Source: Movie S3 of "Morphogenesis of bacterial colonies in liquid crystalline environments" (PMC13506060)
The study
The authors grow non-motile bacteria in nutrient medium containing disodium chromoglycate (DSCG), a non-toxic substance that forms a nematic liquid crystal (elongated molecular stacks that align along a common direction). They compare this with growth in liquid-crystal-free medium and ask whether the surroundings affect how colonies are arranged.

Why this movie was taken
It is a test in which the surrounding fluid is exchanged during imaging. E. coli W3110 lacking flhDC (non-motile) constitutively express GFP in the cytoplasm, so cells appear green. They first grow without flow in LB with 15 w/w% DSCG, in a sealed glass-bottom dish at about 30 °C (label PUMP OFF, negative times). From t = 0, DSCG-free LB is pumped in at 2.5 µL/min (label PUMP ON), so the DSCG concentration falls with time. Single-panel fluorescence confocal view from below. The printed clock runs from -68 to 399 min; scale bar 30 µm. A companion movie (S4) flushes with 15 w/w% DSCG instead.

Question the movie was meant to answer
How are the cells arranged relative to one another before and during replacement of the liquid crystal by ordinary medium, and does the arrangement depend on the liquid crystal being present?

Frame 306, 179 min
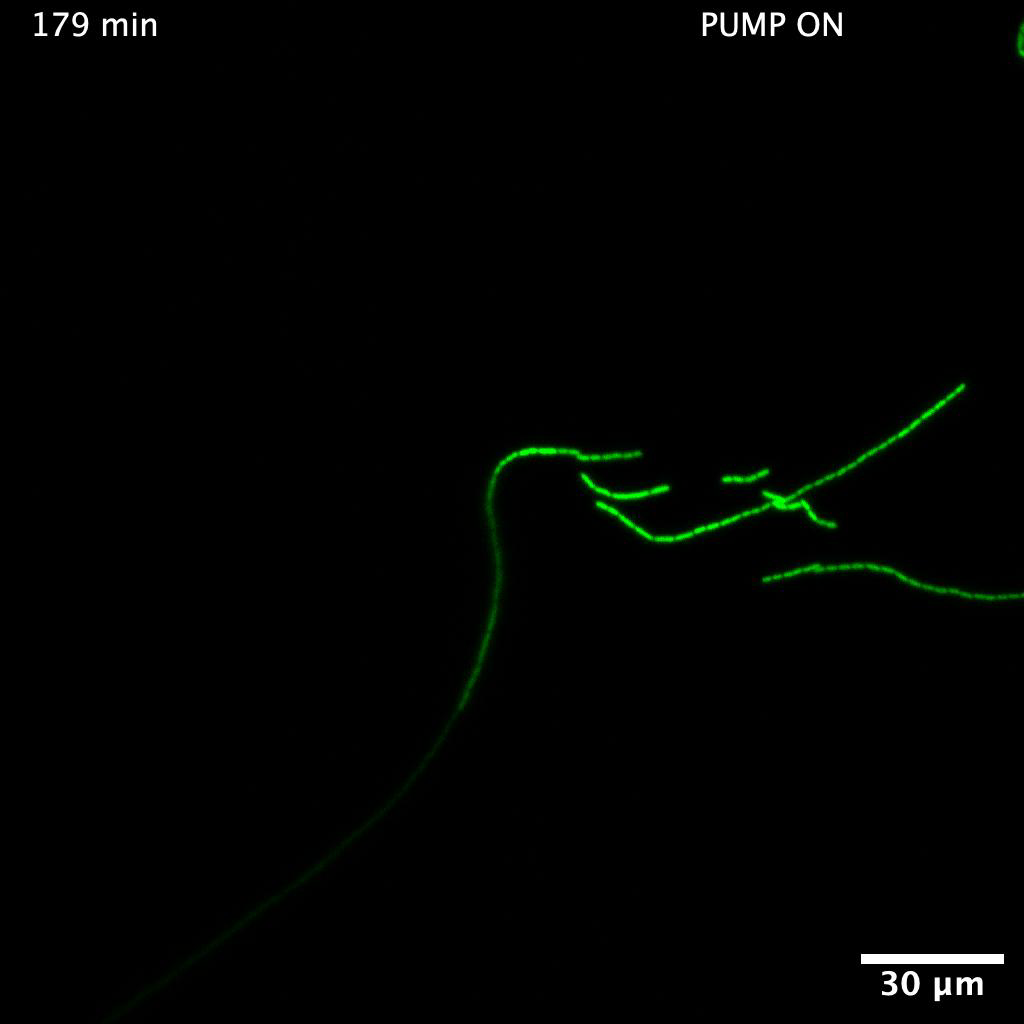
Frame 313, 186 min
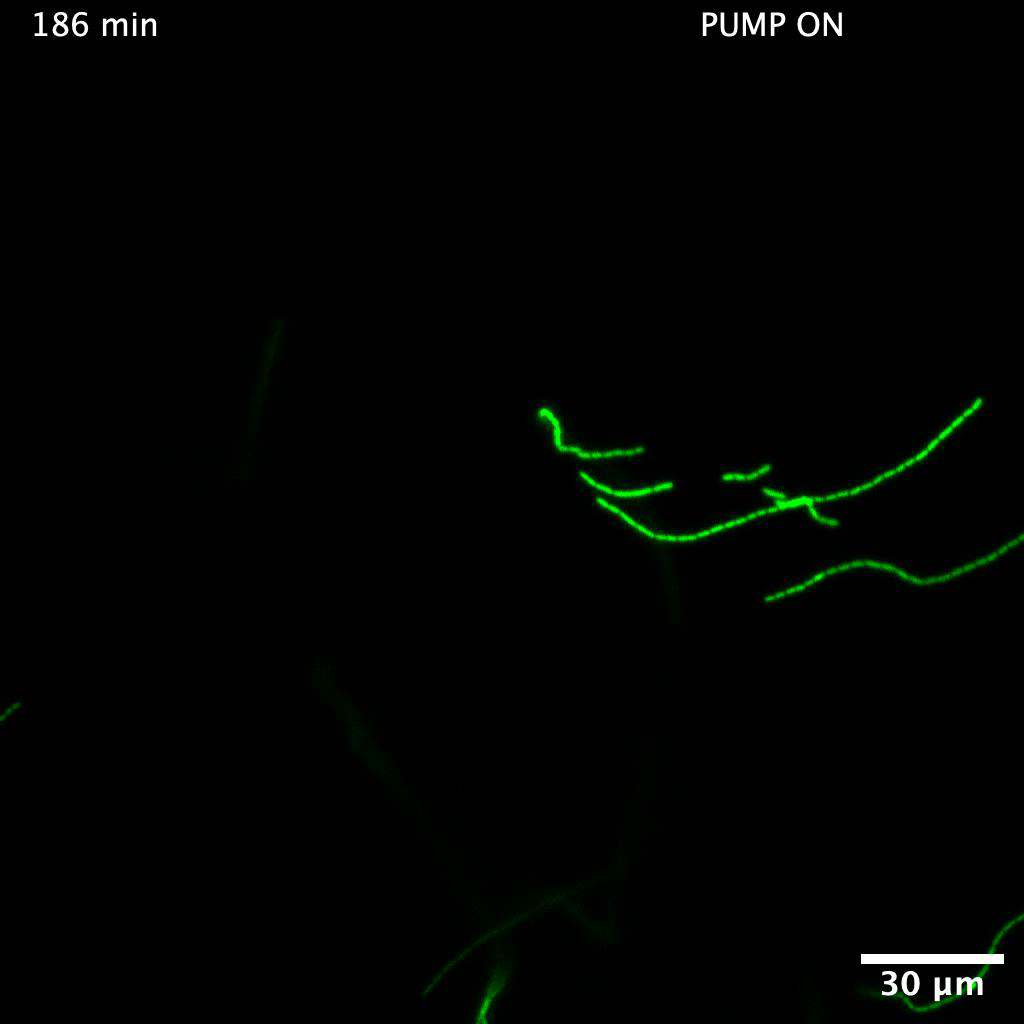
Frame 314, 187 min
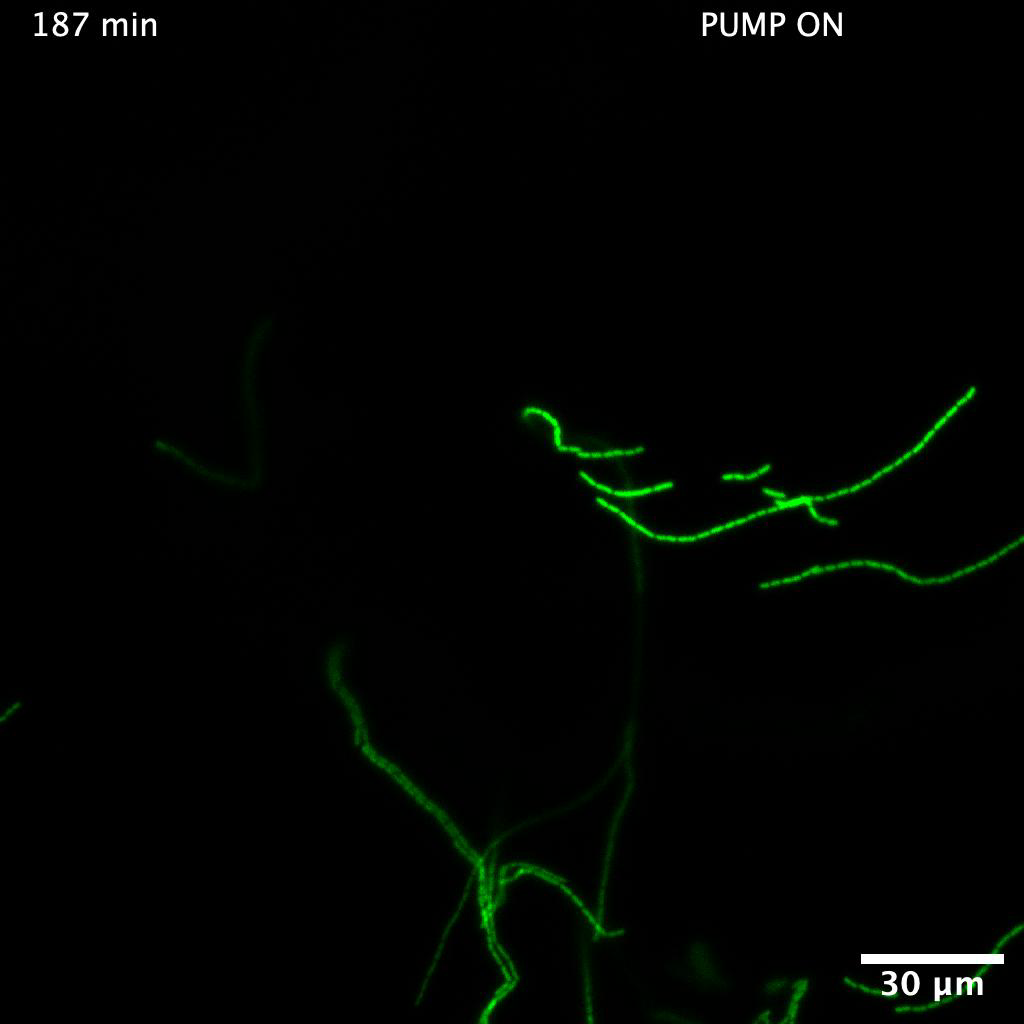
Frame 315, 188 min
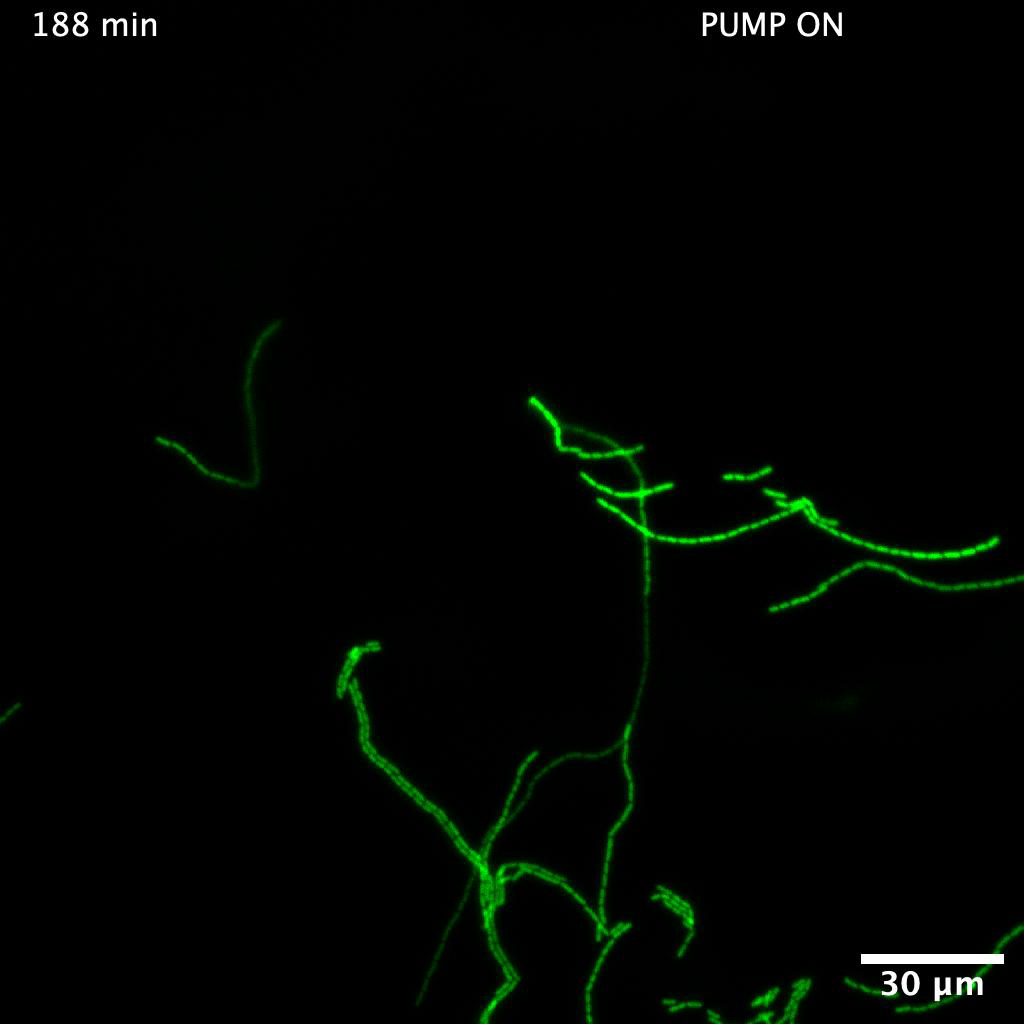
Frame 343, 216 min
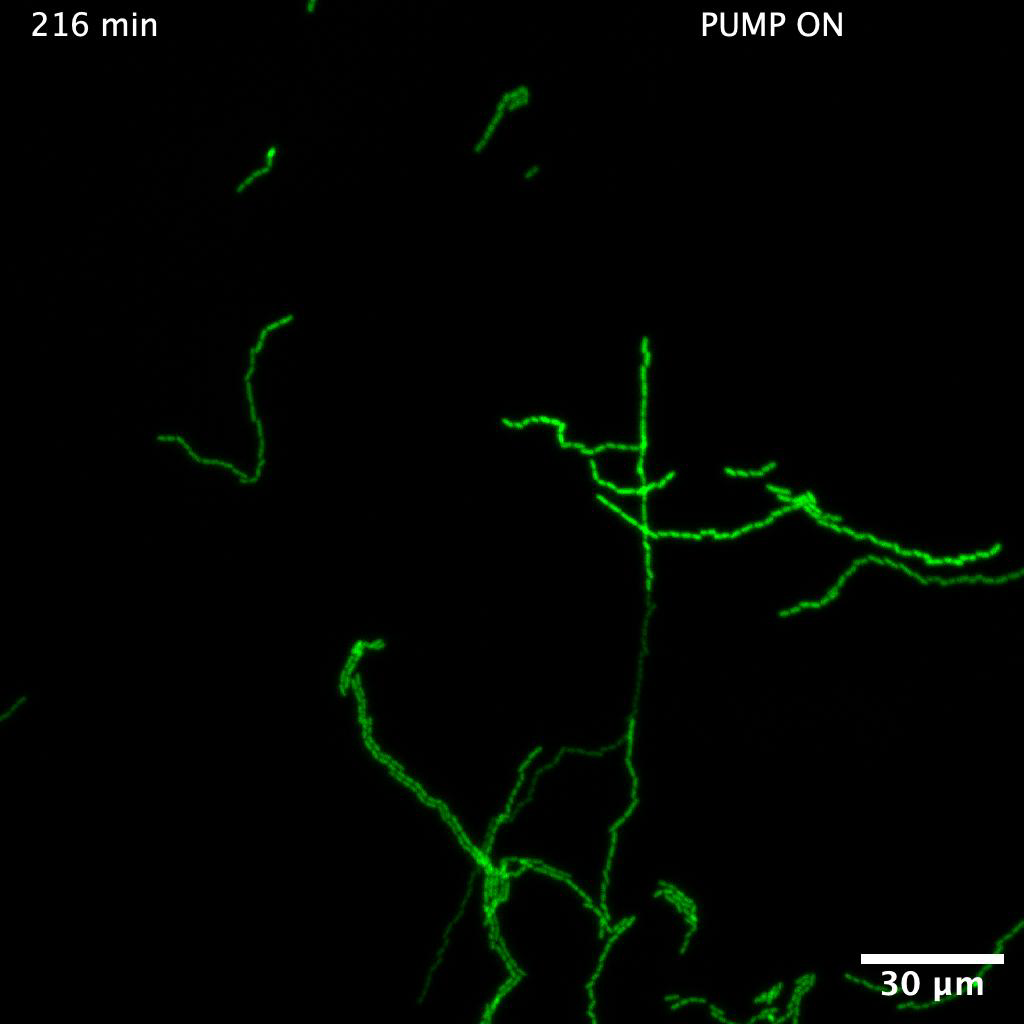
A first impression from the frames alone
Sweep, settling, arrest and loss of smoothness come together, as if a nematic-to-isotropic boundary crossed the field. Seen: at 179-189 min unpinned chains swing by tens of µm. By 193 min chains and isolated fragments hundreds of µm apart have reached the focal plane and stopped. Files smooth at 188 min are visibly zigzag by 198 min. Established: elongated inclusions in a nematic are elastically repelled from aligning walls, and a moving phase boundary can drag them. Inference: local DSCG may have crossed the end of the nematic phase at about 185-193 min. Loss of elastic lift would let chains sink and stick, and loss of alignment would let junctions hinge. One event could then explain changes the notes treat separately.

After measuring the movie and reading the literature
Floating bacterial chains drop and freeze during washout
In one washout experiment, about three hours after ordinary medium began replacing the liquid crystal, bacterial chains above the glass dropped onto it and stopped within about three minutes, and most of those measured then slowly turned from smooth lines into zigzags; why they dropped was not tested.

The claim that needs most care comes first: nobody has seen a nematic-to-isotropic boundary here. Polarised light, an inflow tracer and chain height are missing, there is one washout movie, and the event happens once. What can be tested is whether the listed changes happen, and together.

Non-motile E. coli in a nematic grow as long single files. In Movie S3 plain medium replaces the liquid crystal. At 183-186 min faint out-of-focus haze appears; by 188-189 min it has become sharp files, bundles and fragments. All four regions I chose around new objects fill at 187-189 min. Frame-to-frame correlation rises from 0.67-0.87 to 0.994 at 190 min and stays near 0.99 for over two hours, pump on. Pieces pinned earlier stay sharp, so this is not refocusing. Arrival runs from the bottom of the image to the top, 47 of 53 tiles at 187-190 min. This suggests something travelling, but tiles share chains and starting height could matter.

Smoothness behaves differently. Three of four traced files roughen by 216 min; the fourth stays near 6° until later. The best-followed file has 5-6° before settling, 7° at 190 min, 13° at 216 and 16° at 263. Its sideways deviation was already rising before settling, and one smooth-looking chain in constant liquid crystal scored 8.7°. So settling is a step, and zigzagging a slow process beginning around it. Large sweeps also occur at 52-90 min and from 165 min.

The flush at constant 15% DSCG shows neither arrest nor zigzag through 509 min. That supports a link with dilution, from one control. It does not separate lost elastic repulsion from lower viscosity and density. A pump transient or a bubble is less likely but open, and a second abrupt event at 334-336 min lifts or removes pieces.

Growth is awkward. The dim arm doubled in about 50 min until 136 min; after settling total length rose 24% in 133 min, and the one isolated cell grew from 4.2 to 5.5 µm in 128 min. Yet two pieces already grew slowly before settling, so settling cannot be named as the cause.

The paper reports disintegration and residual adhesion after flushing; its Fig. 2B, which I could read only as a caption, starts at 186 min. Levitation of particles by a nematic is known. What remains new is the dated landing step and the lag of the zigzag behind it. Crossed polarisers, a dye in the inflow and z-stacks would decide the cause.

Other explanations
1. Same LC loss, with sinking due only to lower viscosity and fluid density, no elastic lift (about 25%). For: SI lists 0.1 Pa·s at 15% DSCG, far above water. Not separable here.
2. Pump or flow transient, or a detached mat carried in and deposited (about 15%). For: swings and image jumps at 52-90 and 165-185 min; bundles arrive that did not grow in the field. Against: all stop within about 3 min and stay for 2.4 h with the pump on.
3. Air bubble, meniscus or partial drainage pressing everything flat (about 10%). For: near-total immobility, slow growth, second abrupt event at 334-336 min when pieces lift out of focus and some leave. Against: no bubble edge seen; loose specks cross from about 331 min.
4. Focus jump, drift, splice or display artefact (under 3%). Against: pinned cells stay sharp; objects sharpen one after another; drift slow and shared.
5. Photodamage or nutrient/oxygen shortage for the slow growth (open). For: two pieces grew slowly before settling. Against: S4 keeps growing. It does not explain the descent.

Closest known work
Nearest opened: PMC13506060 (source, opened). Same movie; reports disintegration and adhesion after LC removal. Left as new: the dated three-minute settling and arrest, its arrival order, and the lag of the zigzag.
PMC5793522 (opened at keyword passages; nematic colloid review): particles levitate in the middle of a nematic layer; cites levitation of metal wires (Lapointe 2004, not opened). Differs: no living chains, no washout.
PMC9243289 (opened at keyword passages): depletion aggregates disperse on dilution unless other adhesion takes over. Differs: no liquid crystal, no settling chains.
PMC6155032 (listing only, not opened): colloids steered by nematic elasticity near wavy walls.
Searches in checks returned no closer case; they cover only open titles and abstracts.

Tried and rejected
Focus jump or splice: rejected. 'Everything changes together': rejected for smoothness. Sweep as part of one event: weakened by swings at 52-90 and from 165 min. Left-right front: no order (rho −0.12). Growth slowdown caused by settling: not supported, since two pieces were slow beforehand and the dim arm is clipped or dim after 136 min (98.9 µm at 166, 104.3 at 178 min). Automatic traces that jumped to other files (parts of) were discarded. Not run: Brownian jiggle in S1, and jitter of pinned pieces before versus after 189 min.

